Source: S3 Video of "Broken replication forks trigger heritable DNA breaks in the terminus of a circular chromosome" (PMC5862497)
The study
The authors use time-lapse microscopy and genome sequencing to ask what happens to the terminus region of the circular chromosome, the last part to be replicated and segregated, in E. coli mutants defective in repairing DNA double-strand breaks.

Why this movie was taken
It is one of the time-lapse examples for the recA mutant, which lacks homologous recombination but keeps the RecBCD enzyme that degrades linear DNA. Living cells grow on an M9 glucose agarose pad at 30°C. They make the fusion protein yGFP-ParB, which binds a parS site inserted at ydeV, next to dif in the terminus, so each visible copy or unseparated group of copies of this locus appears as a green focus. Cells look dark on a magenta background (probably a phase-contrast image, not stated). Single panel, 67 frames, one every 10 min, about 11 h in total; the frame number is printed at lower right. Scale bar 2 µm. Any letters, arrows or stars are the authors' annotations.

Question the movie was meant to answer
How do recA cells grow and divide over successive generations, and how is the terminus focus passed to the daughter cells?

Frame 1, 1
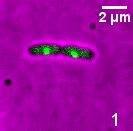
This pair of *E. coli* sisters has almost finished, or just finished, dividing: a deep constriction separates two rods of about 2.6 µm, and each already holds one yGFP-ParB focus, so both have inherited the terminus locus. The fainter signal filling each cell is probably unbound yGFP-ParB.

In normal *E. coli*, two replication forks leave oriC and meet in the terminus, opposite it on the circle. MatP helps keep the sister termini together near midcell. As the septum closes, the DNA pump FtsK sorts them to either side, and XerCD recombination at dif resolves any chromosome dimer. The terminus therefore starts a new generation near the new pole, then moves toward midcell. Here one focus already lies near midcell, while its sister's is somewhat nearer the shared septum, which suggests that separation was not very recent. A single focus could still hide two unseparated copies.

Without RecA, a double-strand break cannot be repaired by recombination with the sister copy, while RecBCD can still digest the broken ends. Losing ydeV DNA this way would remove the parS site and hence the focus. The movie can therefore test whether every descendant keeps its focus and continues to divide. At this point both cells look intact.

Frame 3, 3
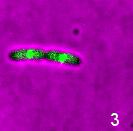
Both sisters are elongating while they stay end to end. Their combined length rises by roughly 9% in 20 min, from about 5.2 to 5.6 µm, so both cells are metabolically active and adding new wall, probably along their sides by MreB-guided synthesis. At this pace doubling would take more than two hours, although so short an interval gives only a rough rate.

Each sister still has one yGFP-ParB focus, so neither has visibly lost the terminus locus. In one cell the focus shifts away from the shared septum to about midcell, as expected when the terminus leaves the new pole. Its sister's focus hardly changes position and stays slightly to the septal side of midcell.

The foci look broader and brighter, but the diffuse signal also varies, so focus or exposure could explain this. With no second spot resolved, it is not evidence that the terminus has been replicated.

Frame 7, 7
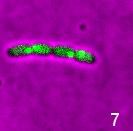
Both sisters are now dividing again and separating copies of the terminus, so ydeV has been replicated in each. In the sister that leads, the yGFP-ParB focus first stretches along the cell and shows two lobes, which blur together again before parting. The other sister keeps a compact focus longer, then splits it late in the interval. Each now has one focus on either side of a new midcell constriction, clear in the leading sister and shallower in the other.

Separation at the constriction fits FtsK sorting DNA that MatP has held together until late in the cycle, though neither protein is seen here. Close, lobed foci that merge again probably reflect sister loci still linked or loosely tethered. No future daughter lacks a focus.

Combined length reaches about 6.9 µm, still a doubling time slightly over two hours. Constriction after only about one-third growth since clock 1 suggests that the first division had finished well before the movie began, rather than only just.

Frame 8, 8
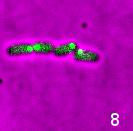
The leading sister has now split into two daughters, each about 1.9 µm long. They no longer lie in line: they have pivoted and slipped sideways where the constriction was, so little rigid wall can still join them. Amidases that cut septal peptidoglycan normally allow this separation, and continued elongation against the agarose probably pushes the freed ends past each other.

Each daughter keeps one yGFP-ParB focus, close to the new pole. This is where the terminus belongs just after division, and it shows that both inherited ydeV. The two foci face each other across the junction, no farther apart than before, so the realignment probably reflects the cells pivoting rather than active DNA movement. Whether any DNA still connects them cannot be seen.

The other sister holds its two foci on either side of a still shallow constriction, so it lags in division although its terminus copies have separated.

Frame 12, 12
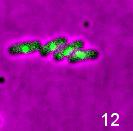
The lagging sister has completed its division, so the family now has four cells, and each has moved its terminus locus from the new pole to about midcell. This resets the chromosome for the next cycle, with the terminus where the next septum should form. Three daughters show a central yGFP-ParB focus within about 10 min. In the outermost daughter of the late division it stays near the new pole at first, then moves inward over the next 20-30 min. MatP probably helps hold the terminus at midcell by linking it to the division machinery, whereas a lingering sister linkage could explain the delay.

Summed cell length rises by roughly 30% in 40 min, faster than my earlier estimate of a two-hour doubling, though tilted, touching cells are hard to measure. As the cells elongate, they slide into a staggered row.

All four keep a focus, so no terminus loss is visible yet. One daughter's focus is now stretched lengthwise, perhaps newly replicated copies, but no second spot is resolved.

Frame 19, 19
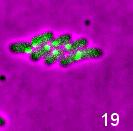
Three of the four cells have completed another division, making seven cell bodies, about 90-110 min after the previous round. In each case the yGFP-ParB focus separates before the halves pivot apart, and it ends up near the new pole of each daughter. The first cell to split its focus is the one that looked stretched at clock 12, which supports replicated copies already being present then.

Its sister at the far end of the row is the last. It has lengthened by roughly 40%, but its focus only becomes two-lobed late and then blurs together again, so its terminus copies are probably still close or linked. Sisters born together are thus already out of step, which ordinary variation could explain.

One new daughter shows a changed signal: its yGFP-ParB is brighter throughout the cell and its polar focus less distinct. Degradation of the parS region could release yGFP-ParB like this, but a bright patch remains at the new pole. One time point cannot establish terminus loss; the other five newborn daughters keep clear foci.

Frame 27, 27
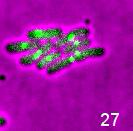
The late cell is finally separating its terminus copies, after about 80 more minutes of growth without completing division. It lengthens by about 40%, to nearly 5 µm. Its midcell yGFP-ParB focus becomes two-lobed after about 50 min, blurs together, then resolves into two spots flanking a kinked midcell, where a septum is probably forming. Because RecA is needed to induce the SOS division inhibitor SulA, that pathway is an unlikely cause. Slow replication, or linked termini with unsegregated DNA blocking the septum, could explain the delay.

The six newborns elongate without dividing again. Most foci move off the new pole within 10-30 min; others, including the outermost cell's, take longer. One lower cell's focus is now stretched lengthwise, possibly newly replicated copies.

The daughter with brighter diffuse signal regains a distinct focus that moves inward, so terminus loss, which I raised at clock 19, is not supported; it may simply contain more yGFP-ParB. All seven cells retain the locus.

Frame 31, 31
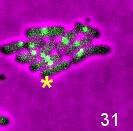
The late cell finishes dividing but fails to give each daughter a terminus focus. Two yGFP-ParB foci persist near its septum for at least 30 min (arrows), then one daughter (asterisk) has only diffuse signal and its sister keeps one elongated focus. Two spots at clock 27 therefore did not guarantee segregation, as I implied.

The vanished focus lay right at the septum. Terminus DNA still crossing there was probably broken as the septum closed; without RecA it could not be repaired, and RecBCD could digest the end through ydeV, removing parS. Alternatively, both copies were pulled into the sister, whose elongated focus could contain two. The disappearance within 10 min fits either, and the break itself is not visible.

Neighbouring cells show that normal inheritance continues: the upper-right cell separates two foci and divides, with each daughter keeping one, and the two leftmost cells also separate theirs. The brightly diffuse cell still has a single focus, now near midcell.

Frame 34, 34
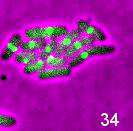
The asterisked daughter still has no terminus focus 30 min later, while its diffuse yGFP-ParB persists. Momentary defocus is therefore an unlikely cause, and lasting absence of parS is better supported, whether by degradation or failed inheritance. This cell lengthens only slightly, whereas its sister grows by roughly 10%. Loss of essential DNA could slow it, but the interval is too short to tell. The sister's focus changes from elongated to a single compact spot without resolving along the cell into two, which weakens the idea that it captured both copies but cannot exclude it.

The lower cell beside the asterisked one segregates its terminus normally. Its focus, stretched and then briefly compact, stretches again after 20 min and 10 min later is shared out, one spot to each parting daughter. Division next to the failed cell can thus still distribute both copies.

The brightly diffuse cell behaves differently. It keeps a single bright focus near midcell and does not divide, although it has grown from about 2.1 to 3.3 µm since its birth around clock 18-19, about 150 min ago. Its terminus copies, if replicated, have not parted.

At the left edge, a newborn pivots away from its sister as its focus moves from the new pole to midcell, the usual reset. Every visible cell except the asterisked one still has a focus.

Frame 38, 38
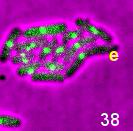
The asterisked cell now looks stalled: over 40 min it lengthens by only about 5%, and its terminus focus never returns. That persistence makes lasting absence of parS still more likely. Arrested growth would fit wider DNA loss if RecBCD degradation continued past ydeV, though the degradation is not visible; in recB mutants, arrest of such cells is instead credited to the HipA toxin, which outlasts its antitoxin once the terminus hipBA genes are lost (PMC7326373). The long, bent cell beside it, its sister, grows by about a quarter and becomes markedly elongated (marked "e"). It keeps a single focus near its bend and shows no clear division. SulA induction still needs RecA, so incomplete replication or segregation is a more plausible reason for delay. If it inherited a damaged or linked chromosome, its next division should reveal it.

Other relatives cycle on. In one upper central cell the focus stretches lengthwise, splits after about 30 min, then the copies move well apart 10 min later. Several neighbours show lobes that re-merge, so brief separation often precedes stable segregation here. In the top cell, the focus shifts to about midcell without splitting.

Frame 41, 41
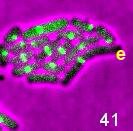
The healthy relatives complete terminus segregation and division, while the asterisked cell remains arrested. In the left-edge cell, one yGFP-ParB focus stretches within 10 min, and by 20 min the daughters are parting with a focus each; they then pivot apart. The upper-right cell follows a similar course, and an upper-left neighbour, whose lobes briefly merged, separates its copies stably. Once linkage is released, segregation is evidently quick. One upper-right daughter's focus passes midcell and ends near its old pole, so the usual midcell reset is not precise.

The asterisked cell shows no net lengthening and no focus, now about 100 min after losing it. This strengthens the case for lasting terminus loss, although growth arrest alone does not prove that much of the chromosome is gone.

Its sister, "e", still grows by roughly 15%, so biosynthesis continues despite delayed division. Its broadened focus sits at the bend, where the cell may be narrowing, but no two copies are resolved. The bright top cell also lengthens with one focus, now off-centre.

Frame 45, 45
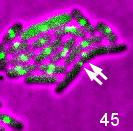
Cell "e" has finally separated its terminus copies, about two hours after the division that left its sister without one. Its single yGFP-ParB focus stays at the bend for 20 min, then splits within 10 min into two spots about 0.7-1 µm apart (arrows). One lies at the narrowing midcell itself, the other in the arm beyond it. It has therefore replicated ydeV, and its chromosome is not simply dead. This resembles the arrangement seen before the earlier loss, when one focus also lay at the septum, so DNA may still be crossing there. The spot at the narrowing is at first the fainter, which could reflect less bound protein or slight defocus; it does not yet show loss.

The asterisked cell remains focus-free and does not lengthen, now about 140 min after its loss.

Both upper-right daughters move their foci abruptly to midcell after about 30 min, so the off-centre position I noted at clock 41 was only temporary. Several central relatives show stretched or two-lobed foci, probably newly replicated copies not yet stably separated. The bright top cell elongates with one focus.

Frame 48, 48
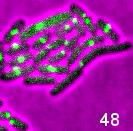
Cell "e" repeats its parent's failed terminus inheritance. Its two yGFP-ParB foci, one of them at the septum itself, stay apart for about 20 min and draw together to about 0.5 µm over the next 10; then only one remains as the cell pinches apart. One daughter keeps that focus at its new pole; the other, nearer the asterisked cell, has none. Foci pulled toward the septum suggest DNA still tethered across it. Breakage at closure, then RecBCD degradation through ydeV, is likely, although merging of both copies in one daughter is not excluded.

Because "e" is the asterisked cell's sister, two successive losses suggest an inherited lesion. In recB mutants, the proposed one is a broken fork's linear tail still attached to the circular chromosome and cut by the septum at each division; in recA cells RecBCD is thought to degrade the broken arm and so usually clear it (PMC7326373). Here clearing may have been incomplete. The asterisked cell remains focus-free and stalled after about 170 min.

Several central relatives separate their foci, with one copy on each side, so this failure is confined to one branch. The upper-right cell's stretched focus also resolves into two.

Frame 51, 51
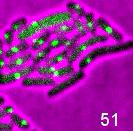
The failed inheritance in "e" is holding. The daughter without a terminus (newly asterisked) shows no yGFP-ParB focus for 30 min, so lasting absence of parS is better supported than defocus. It shows no clear lengthening, and the first focus-free cell still shows no growth. The pattern resembles the earlier loss, though arrest of this second cell is not yet established.

Its sister keeps one compact focus, which leaves the new pole within 10 min, reaches just over 1 µm from it, then slips partly back, well short of midcell in this unusually long cell. No second copy resolves, giving no support to capture of both, but the cell's far pole has now grown out of view, so its total length and anything beyond cannot be judged.

The lower central relative offers a useful contrast. Its stretched focus separates into two within 10 min, then the copies end up facing each other across the parting junction, one per daughter. Foci close to the septum are therefore not by themselves a sign of impending loss, as I implied at clock 48. The upper-left and top-right cells also divide with a focus in each daughter, whereas the bright top cell remains undivided with one off-centre focus.

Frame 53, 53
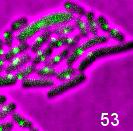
The healthy relatives carry terminus separation through to division within 20 min. In the upper-right edge cell, the yGFP-ParB focus stretches into two lobes within 10 min; 10 min later two daughters are parting, each with a focus. A lower-left cell follows the same sequence, and a central neighbour's focus stretches, then resolves into two. The daughters that had facing foci at clock 51 now carry them near midcell, confirming normal inheritance and reset.

The long survivor's only visible focus moves farther from its new pole but fades markedly. It may have less bound yGFP-ParB or have drifted out of focus; because a faint spot remains, this is not yet terminus loss. The two focus-free cells still lack foci and barely lengthen (about 3% at most), so the second now increasingly resembles the first, arrested one.

The bright top cell's focus shifts toward midcell and becomes harder to distinguish from diffuse signal, while the cell remains undivided.

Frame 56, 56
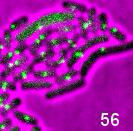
The long survivor from "e" keeps its terminus. The faint yGFP-ParB focus noted at clock 53 is clear again and now lies farther from the new pole, so the fading reflected optical focus or ParB occupancy rather than loss of parS. Only one distinct focus lies in the visible 5 µm of this long cell. Its terminus may not have been duplicated, or its copies may remain together, though its far end is out of view.

Both focus-free cells stay arrested, with no measurable lengthening in 30 min, so the second now repeats the first's fate. Extensive chromosome loss would predict this, as would a toxin released from control by loss of its antitoxin gene in the terminus.

In the bent cell beside the survivor, the focus dims, then becomes bright and broad near a probable constriction. The far half shows no separate focus, but one frame cannot establish another loss.

Elsewhere, several relatives separate their copies; in one left-hand cell, close foci blur together before parting again. The central pair resolved at clock 53 re-merges, so that separation was not yet stable. The bright top cell elongates slightly, undivided, with one focus.

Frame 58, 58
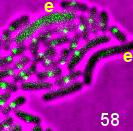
The two elongated cells (newly marked "e") keep growing with no division visible, but their terminus signals weaken. The top cell's yGFP-ParB focus is distinct after 10 min, then cannot be separated from its strong diffuse signal. The long survivor's focus is compact, then broad and dim. With no division seen near either focus, breakage at a closing septum is not a natural explanation. Defocus, lower ParB occupancy or looser packing of the locus is likelier, as the survivor's earlier fading and recovery showed.

The survivor's near pole advances past its focus-free sister, probably pushed by its own elongation, while both focus-free cells remain arrested.

In the bent neighbour, the broad focus becomes compact again on one side of the probable constriction. The far half still shows none, so failed inheritance is possible, but division is not clearly complete.

Healthy segregation continues: a central cell's stretched focus resolves into two within 10 min, and the copies move farther apart over the next 10. An upper-left cell with paired foci now appears to be parting, with a faint focus in each half.

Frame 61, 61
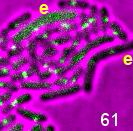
The long survivor from "e" now probably separates two terminus copies, about two hours after the division that left its sister without one. Its broad, dim yGFP-ParB signal first becomes a compact spot at the bend, then two weak spots about 0.7 µm apart after 20 min, and 10 min later these lie 1.8 µm apart, the one at the bend fainter. If both are real, replication has passed ydeV, which supports my view that the dim signal was not terminus loss. They separate without an obvious constriction, so the cell's extra length reflects growth outpacing division. Both focus-free cells remain arrested.

The bent neighbour's compact focus spreads into a diffuse patch while the cell looks continuous, so the failed division I suspected is not supported. Followed back through the crowded colony, it appears to have been born in the second round of divisions and not to have divided since. The top cell still elongates undivided, its focus masked by diffuse signal.

Two lower central relatives show normal inheritance. The one nearest the focus-free cells splits its focus within 10 min, and its daughters then pivot apart with one focus each. Its neighbour splits its focus after 20 min, and its halves are parting 10 min later.

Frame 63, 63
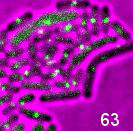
Cell "e" on the right now looks like a chromosome preparing to segregate, or one that has already replicated its terminus more than once. Its two yGFP-ParB foci persist for 20 min, so both are probably real and ydeV has been replicated. After 10 min the one in the far arm is itself double, its halves about 0.5 µm apart, suggesting a third copy; at clock 63 only two clear spots remain, closer together, one either side of the bend. A septum may be forming there, but no constriction is clear. Whether each future daughter keeps a copy will test again for inherited damage in this branch.

The top "e" cell keeps its terminus too. Several patches resolve into one broad, bright focus near midcell, confirming that diffuse signal had masked it. The cell has no visible septum. In the bent neighbour, the diffuse patch is replaced within 10 min by a compact midcell spot, which further argues against loss.

Both focus-free cells remain arrested, with no clear lengthening. Elsewhere, a lower-left pair pulls apart with a focus in each cell, one faint, and foci in an upper-left and a lower cell settle at midcell, the normal reset.

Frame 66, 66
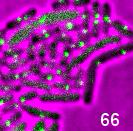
The right-hand "e" cell now probably carries three copies of its terminus but is not seen to divide, about three hours after its birth. Three yGFP-ParB foci, spaced 1-2 µm apart, appear within 10 min and spread over the next 10 into the near arm, the bend and the far arm; at clock 66 the near one is very faint. ydeV has thus probably been replicated more than once since the last division. The spread does not support the septum I suspected at clock 63: the copies look free to move rather than held at a closing division site, so whether damage is inherited again remains untested.

The top "e" cell also stays undivided with one broad focus. In the bent neighbour, the focus comes and goes while the cell elongates, so its absence now is not convincing loss.

Both focus-free cells remain arrested, the first for almost six hours and the second for about three, as extensive chromosome loss or a persistent toxin would predict.

Normal inheritance continues at the colony edge. The uppermost cell splits its focus within 10 min, and by 30 min its daughters have parted with one each. An upper-left and an upper-right cell also resolve two foci, the latter through re-merging lobes. Failure is therefore heritable within one branch, not general to recA cells.

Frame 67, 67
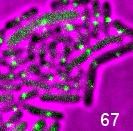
The branch from the first failed inheritance now shows its outcomes side by side. The right-hand "e" cell again shows all three yGFP-ParB spots, in the near arm, at the bend and in the far arm; the near one, almost lost at clock 66, has recovered. Three foci have now recurred over 30 min, so ydeV has probably been replicated beyond two copies with no division seen, although the foci are weak and the cell's far end is out of view. Both focus-free cells remain arrested, and the top "e" cell stays undivided, its single focus now more compact.

The bent neighbour regains a bright, compact midcell focus, so its missing focus at clock 66 was indeed not loss. In the upper-left cell the halves appear to be parting with a faint focus on each side, and in an upper-right cell the copies move slightly farther apart.

Most recA cells in this colony thus pass on the terminus and keep dividing, whereas one lineage twice leaves a non-growing daughter without it. That fits septum-linked breakage and RecBCD degradation, neither of which is directly visible here.

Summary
The *E. coli* terminus is replicated last, held near midcell until late, and shared out as the septum closes. Most recA cells here do this repeatedly. The yGFP-ParB focus splits across midcell, each daughter gets one copy near its new pole, and the focus returns to midcell, usually within 10-30 min. The first sisters divide between about 70 and 90 min, and seven cells are present by 180 min.

At about 300 min (clock 31), one late-dividing cell leaves a daughter without a focus. Its sister, "e", elongates and separates two foci at about 430 min, but at about 470 min (clock 48) it too leaves a focus-free daughter. Both focus-free cells stop growing. The long survivor keeps growing to 660 min with no division seen and probably three weak foci (clocks 64-67), though its far end leaves the field. Each time, the doomed focus lay at the septum. This fits breakage of trapped terminus DNA and, without RecA repair, RecBCD degradation through ydeV; neither step is visible.

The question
The movie answers partly. Clearly, most recA cells grow, divide and give each daughter a terminus focus (clocks 7-19, 31-34, 51-53), while one branch fails twice as cells divide (clocks 27-31 and 45-48). Each time one daughter keeps a focus and the other lacks one and stalls (clocks 34-67). The two failures are mother and daughter divisions, followed frame by frame, so the tendency to lose the terminus looks heritable. It rests on two events here, but another recA movie of the study also shows two successive losses, after which the surviving line resumes normal division. Fading foci that recovered (clocks 56, 67) show that only lasting absence counts. The proposed lesion, from recB mutants, is a broken-fork tail attached to a circular chromosome; RecBCD should usually remove it in recA cells (PMC7326373). The movie cannot distinguish DNA degradation from both copies entering one daughter, nor show the cause or general frequency of loss.

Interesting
1. Three cells elongate without a visible division, although SulA induction requires RecA. The top "e" cell descends from the other founding sister, so it lies outside the failing branch; born around clock 18-19, it grows from about 2 to 6 µm in almost eight hours and never divides, keeping one focus in strong diffuse signal. The bent cell beside the survivor apparently does the same, reaching nearly 5 µm. The survivor instead multiplies its foci. Stalled replication in the first two, and nucleoid occlusion in any, could block division. The elongation is clear, the cause a guess. Test sulA and slmA deletions with FtsZ and origin markers.

2. Focus-free cells stop lengthening yet keep their shape and diffuse yGFP-ParB, the first for six hours. They may have lost much of the chromosome, or only the terminus: in recB mutants such arrest is credited to HipA toxin outlasting its antitoxin after hipBA is lost (PMC7326373). I am confident of the arrest, not of its cause. Test with DNA stain, parS at several distances from dif, and hipA deletion.

3. Sister foci often become lobed, re-merge, then part, even in healthy cells (clocks 7, 19-27, 53-56). Residual linkage or MatP cohesion could explain this; limited resolution could mimic it. I am moderately sure. Test with faster imaging, matP deletion and altered topoisomerase IV activity.

